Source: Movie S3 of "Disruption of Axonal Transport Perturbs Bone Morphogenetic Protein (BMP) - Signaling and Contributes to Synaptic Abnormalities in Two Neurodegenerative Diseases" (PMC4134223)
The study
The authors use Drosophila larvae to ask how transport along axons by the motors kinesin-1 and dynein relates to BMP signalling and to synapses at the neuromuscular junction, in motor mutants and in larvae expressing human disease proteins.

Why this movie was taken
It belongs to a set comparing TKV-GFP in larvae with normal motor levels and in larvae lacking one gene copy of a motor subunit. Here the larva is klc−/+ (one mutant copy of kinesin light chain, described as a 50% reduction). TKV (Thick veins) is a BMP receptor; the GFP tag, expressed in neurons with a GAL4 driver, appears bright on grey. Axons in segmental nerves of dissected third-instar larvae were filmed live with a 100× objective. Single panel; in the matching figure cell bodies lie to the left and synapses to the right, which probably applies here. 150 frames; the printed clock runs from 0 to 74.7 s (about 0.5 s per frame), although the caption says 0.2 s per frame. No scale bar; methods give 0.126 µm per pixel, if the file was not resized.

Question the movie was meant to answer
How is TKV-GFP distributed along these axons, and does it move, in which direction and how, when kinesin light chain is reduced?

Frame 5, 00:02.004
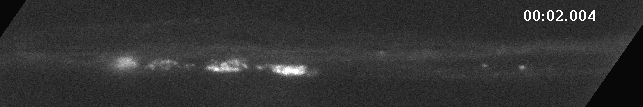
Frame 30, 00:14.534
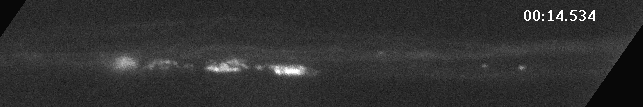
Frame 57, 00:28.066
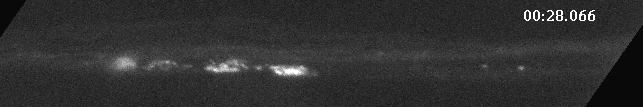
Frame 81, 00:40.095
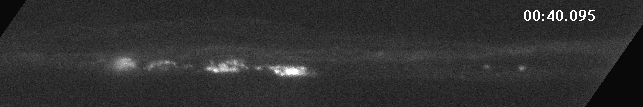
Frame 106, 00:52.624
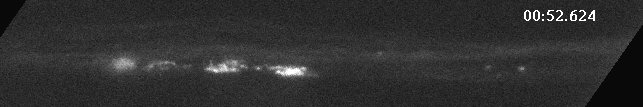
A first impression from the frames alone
Several vesicles halt or merge near one site, as if traffic were queueing there. Seen in the tracked frames: one vesicle stops beside the diffuse accumulation at about 13 s, stalls, advances about 1 µm and stops again. A second reaches the cluster edge at about 57 s, and the edge brightens for several seconds. A third waits about 1.5 µm short of it. Repeated stopping within a few micrometres is more than random pausing would readily give. Inference: there may be a local barrier such as packed organelles, disrupted microtubules or a narrowing, which would favour a jam over passive endosome storage. Too few vesicles and unresolved axon identity keep this tentative.

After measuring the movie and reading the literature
Vesicles slow at a blockage, but some overtake
In one fly nerve short of a transport motor component, two of three receptor-carrying vesicles in line with a large clump slowed or stopped at its edge, yet two fainter vesicles overtook the slow one, so this is not a single-file queue.

The decisive test, which axon each vesicle occupies, cannot be run on this movie, and the normal movie has no accumulation to serve as a negative control. What follows concerns one accumulation in one nerve.

The first reader saw three faint vesicles stop near the cell-body-side edge and suspected a queue. All three stops are real, though invisible at normal display contrast. The first vesicle stalls at about 12.5 s, slips back, advances about 2 µm and stalls again. Its sequel was missed: from about 61 s it retreats over 4 µm towards the cell body. It runs about 1.9 µm to one side, so probably in another axon (inference). The second reaches the edge at about 56-57 s and stays roughly 7 s. About half of the brightening there is the accumulation shifting left; the rest fades, so fusion is not shown. The third slows from 0.085 to 0.024 µm/s over the final 2.5 µm.

The order of events argues against a queue. Both vesicles that come up behind the slow third one emerge ahead of it, at 0.131 and 0.251 µm/s after 0.175 and 0.237 before, each segment exceeding 300 of 300 reversed-direction controls. Brightness shows they did not exchange identities: the slow vesicle stays near 11-12 units, the first overtaker near 7. They run 0.3-0.4 µm apart sideways when measured after the meeting, so separate overlapping axons remain possible.

A leaky slow zone may survive. Of paused frames in five tracks, 89 of 96 fall within 2.5 µm of the edge against 60 expected (p=0.014). But the tracks were chosen by hand, only two of three on-axis vesicles slowed or stopped, most on-axis paused frames come from one vesicle, one vesicle paused well short of the edge, and one never paused. In the dynein-reduced movie one tracked vesicle likewise stops at a swelling. Ordinary pausing in neighbouring axons is nearly as likely.

The paper shows this movie in Figure 7C as stalled blockages and slow vesicles and reports longer anterograde pauses; the parts examined do not relate pauses to blockage position. The same group had reported blockages that are dynamic and resolve, and a review describes stationary cargo stalling passing cargo and ways round it. This is a new instance of known behaviour. As a side result, this movie alone shows six clear movers, against seven the paper counts across 20 movies, suggesting faint movers were under-counted (inference).

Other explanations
1. Neighbouring axons overlapping in projection with ordinary pauses and reversals; about 0.40. For: A is 1.9 µm off axis; B and F sit about 2 px (0.27 µm) apart in y before they meet and 3 px (0.38 µm) after, so they may run in separate, thin axons; vesicle numbers are tiny. Against: E shares B's row before meeting (y 62.5 and about 62.7) and is displaced to 60.2 afterwards, which could be sidestepping, or simply a sloping axon; B and E change speed at the same edge; S2 has one similar case.
2. True queue behind B; about 0.05. For: B stays 1.5 µm short. Against: 2 of 2 followers pass B with identities preserved, and A leaves backwards.
3. Artefact of drift, glare or noise; about 0.07. For: blob drift of about 2.5 px makes half the brightening. Against: tracks lie well above background and move tens of pixels.
4. Fusion of E with the accumulation: not excluded, unsupported, because the drift-corrected brightening is transient.

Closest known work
Nearest, PMC4039462 (opened by keyword; same group): in cultured larval neurons with reduced kinesin-1 or dynein, APP-YFP blockages are static or dynamic clusters that resolve, 'not fixed, permanent blocks that impeded transport'. Same: motor reduction and leaky blocks. Different: cargo, preparation, and no overtaking near a block in the passages read. What is left as new is small: two overtakings and edge slowing of TKV vesicles beside one blockage in a dissected nerve.
PMC4134223 (opened; the source): same movie; stops not related to position.
PMC6823667 (opened by keyword; review): cites Sood et al. 2018 that stationary cargo and actin-rich regions stall moving cargo and build local jams, and discusses track switching round obstacles. Same mechanism in other cells. Sood 2018 itself was not found or opened.
PMC7873188 (abstract only): pauses at microtubule ends, an alternative barrier. PMC10645962 (abstract only): cargos meet blocked roads and jams and have strategies to cope.

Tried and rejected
Automatic whole-nerve tracking returned 46 'moving' tracks, many wandering along axon stripes, so a nerve-wide stop map was not trustworthy; the stop-position test covers only five hand-guided tracks near the edge. Raw edge brightening as evidence of merging was rejected after drift correction. An identity swap between B and F was tested and rejected by amplitude. Transit through the accumulation was left open: 'transit a' beat its null (z 2.16, null maximum 1.33), 'transit b' barely (1.10 versus 1.04), and they could not be linked. The stall segment of E equals its null maximum because time-shifted nulls overlap the event.

